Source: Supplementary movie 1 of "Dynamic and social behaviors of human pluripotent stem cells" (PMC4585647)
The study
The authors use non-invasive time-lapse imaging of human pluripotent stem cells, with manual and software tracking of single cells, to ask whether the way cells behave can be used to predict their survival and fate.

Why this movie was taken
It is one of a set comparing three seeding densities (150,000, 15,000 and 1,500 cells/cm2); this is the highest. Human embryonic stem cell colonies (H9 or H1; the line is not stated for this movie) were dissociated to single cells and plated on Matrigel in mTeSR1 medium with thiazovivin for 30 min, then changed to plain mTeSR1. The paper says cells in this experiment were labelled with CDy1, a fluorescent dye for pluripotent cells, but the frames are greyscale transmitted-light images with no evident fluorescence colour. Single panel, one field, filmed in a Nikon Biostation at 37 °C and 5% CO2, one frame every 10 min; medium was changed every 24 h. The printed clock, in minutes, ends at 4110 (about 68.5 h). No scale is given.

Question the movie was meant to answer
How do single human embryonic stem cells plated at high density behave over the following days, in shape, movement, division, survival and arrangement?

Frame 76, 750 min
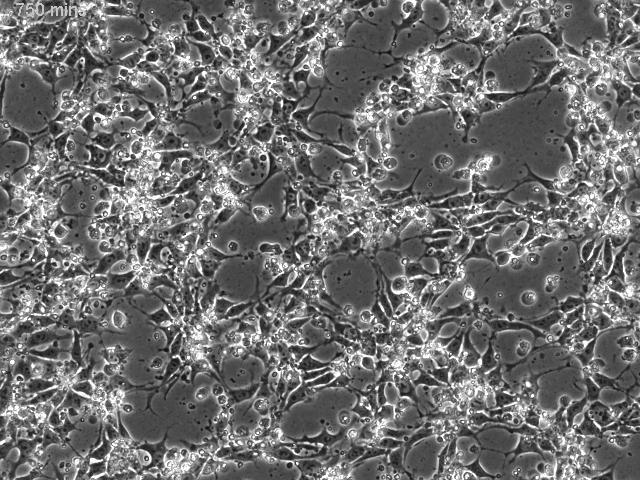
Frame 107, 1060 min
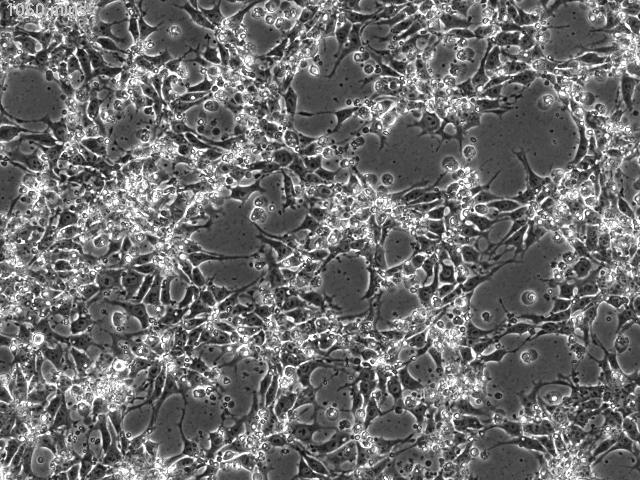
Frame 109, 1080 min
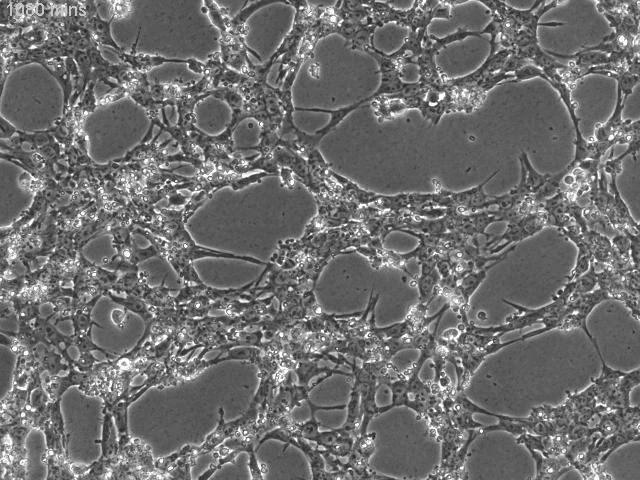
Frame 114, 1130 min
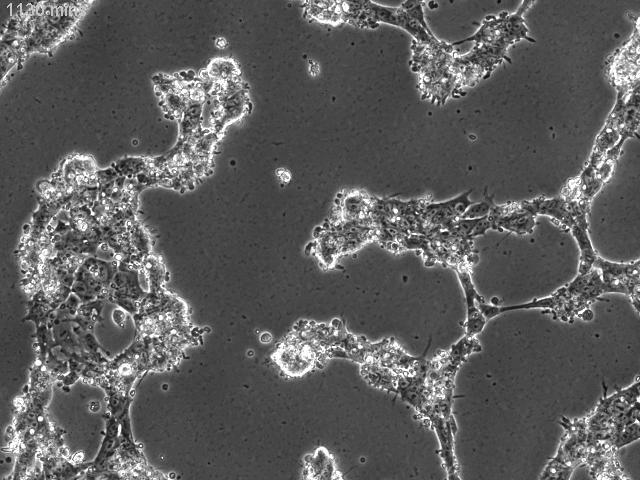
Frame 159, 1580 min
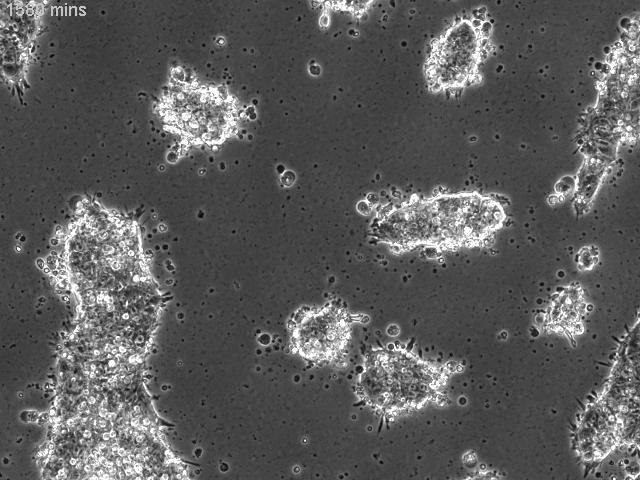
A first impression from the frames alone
The tissue network dewets: openings merge, cords snap and recoil, and cohesive islands remain. Seen: openings enlarge and merge, cords neck and snap between 1110 and 1130 min, their ends recoil into thick clumps, and almost no single cells are left on the cleared ground. Most remaining cords break or withdraw by 1280. Clear ground was measured in the notes at about 11% at 1060, 25% at 1080 and 56% at 1130. Inference: cohesion exceeded adhesion, so the tissue behaved like an active film that dewets, and the previous pattern of openings may set where islands form. This gives a way for dissociated cells to become discrete colonies by rupture of a shared network rather than by growth of each colony from founders, so such colonies would be of mixed origin.

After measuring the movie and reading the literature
Stem cell network tears into islands after wash
In one film, a connected layer of human embryonic stem cells broke up over about two hours after its first medium change, its edges drawing back to leave separate clumps; the cause was not tested.

What could not be tested comes first: one dense field, no drug, no force measurement, no labelled cells. The cause is therefore inferred, and Methods, which says the ROCK inhibitor was replaced before imaging, speaks against the cause I favour.

What is seen is clear. Over 17 hours, densely plated human embryonic stem cells form a continuous meshwork of stretched cells with openings. At the first medium change it comes apart. Clear ground, flat at 11-13%, goes from 10.7% at 1060 min to 54.6% at 1130 and about 63% near 1200. One connected tissue becomes eight pieces by 1120 and about thirteen by 1250. The one cord end measured withdraws about 6 px per 10 min on average. The first reader's observation stands.

Collapse happened at 1 of 3 medium changes in this movie and at 0 of 1 visible changes in movie 2. Edges facing all four directions drew back 4.8-6.0 px between 1110 and 1120, above a method error of 2-3 px, and tissue kept shrinking until about 1190. Shear alone fits this poorly. The later changes are weak controls: those islands were already compact, and segmented tissue also dropped at 2450, mostly debris.

The cells before the change look as cells do under ROCK inhibition. Stellate cells also contract in movie 4a after its first change, and in movie 2 at 40-50 min without any visible wash; the shape measurements do not confirm these cleanly. Inhibitor removal restores cohesion in mouse embryonic stem cells. I give washout of residual inhibitor about 0.55, with a response to fresh medium as main rival.

Dewetting describes the shapes, but contractile tearing would look the same. Smooth muscle sheets show the same sequence and need myosin for it; that is the nearest known result. Mixed colony origin at high density is already shown by tracking and was not tested here.

Openings forecast islands modestly. Tissue depth at 1060 min predicts tissue at 1130 with AUC 0.78 against 0.49 for shifted maps, but maps taken just after the wash do worse, down to 0.62 for 1190, and part of the effect is expected of any retracting sheet.

The paper's Supplementary Fig. S1a pictures the islands at "24 h" but not the break-up. What is left as new is a pluripotent-cell example of a known kind of rupture, starting at routine handling, in one field.

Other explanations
1. Fresh medium itself (pH, calcium, factors, temperature) triggers contraction (about 0.2). For: timing; Methods says no inhibitor remained. Against: 2 later changes here and 1 in movie 2 give no comparable collapse, though on already compact colonies.
2. Shear or pipetting tore weakly held tissue (about 0.12 as sole cause). For: onset at the exchange. Against: edges retreat in all four directions and go on for about 100 min after it. Shear may still have cut the first strands, and flow in the exchange frame could not be measured.
3. Cohesion maturing to a threshold, the wash being incidental (about 0.1). For: movie 2 contracts without a visible wash. Against: clear ground is flat for about two hours and breaks exactly at the wash.
4. Death and wash-off rather than retraction (about 0.03 as main cause). Against: opening rims and a cord end can be followed inward. Some loss is real.
5. Focus, display or field change: rejected; the openings match across the change.
Dewetting and contractile tearing predict the same outlines here and cannot be separated.

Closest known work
Nearest overall: PMC10008632 (opened). Smooth muscle sheets at up to 160,000 cells/cm2 open holes, retract, tear off and round into clusters; modelled as fracture and active dewetting; blebbistatin suppresses it. Same: the sequence and end state. Differs: cell type, spontaneous onset, 3D clusters.
PMC2500174 (opened): ROCK-myosin controls ES cell cohesion; Y-27632 withdrawal on time-lapse restores multicellular structures (mouse), and human ES cells regain morphology on replating without it. Same: possible trigger. Differs: no network rupture in the passages read.
PMC4110749 (opened): at high density most normal hESC colonies at 12 h are of mixed lineage, shown by tracking. Same: mixed origin. Differs: through motility and contact.
PMC6814789 (opened): models clonality loss by colony merging at low density.
PMC7593581 (opened): ROCK inhibition spreads hPSC-derived colonies, the converse.
Douezan & Brochard-Wyart 2012 and Perez-Gonzalez 2019 on tissue dewetting and wetting: seen only as references, not opened.
Left as new: the same kind of rupture in a human pluripotent cell network, starting at a medium change, in one field.

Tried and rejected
Cell spread area and solidity around changes in movies 2 and 4a: dominated by debris loss. In movie 2 at 40-50 min cover changes only 0.408 to 0.401 and solidity 0.93 to 0.92, so the contraction there is by eye only. In movie 4a the fraction of low-solidity objects falls from 0.14-0.19 to 0.00-0.04, but most objects were washed away in between.
Local brightness predicted surviving tissue weakly (0.64 and 0.58).
Patch tracking in exchange frames is unreliable: at the second and third changes the 90th-percentile speed is 16.2 and 14.8 px, higher than at the first (3.8-9.2), from drifting debris and few matches.
At 2450-2460 edges facing S retreat 4.7 px while N advance 2.5, matching a 3 px frame shift. The steps 2440-2450 and 4020-4030 were not put through the edge test.
The first event-detection run gave no output and was repeated.

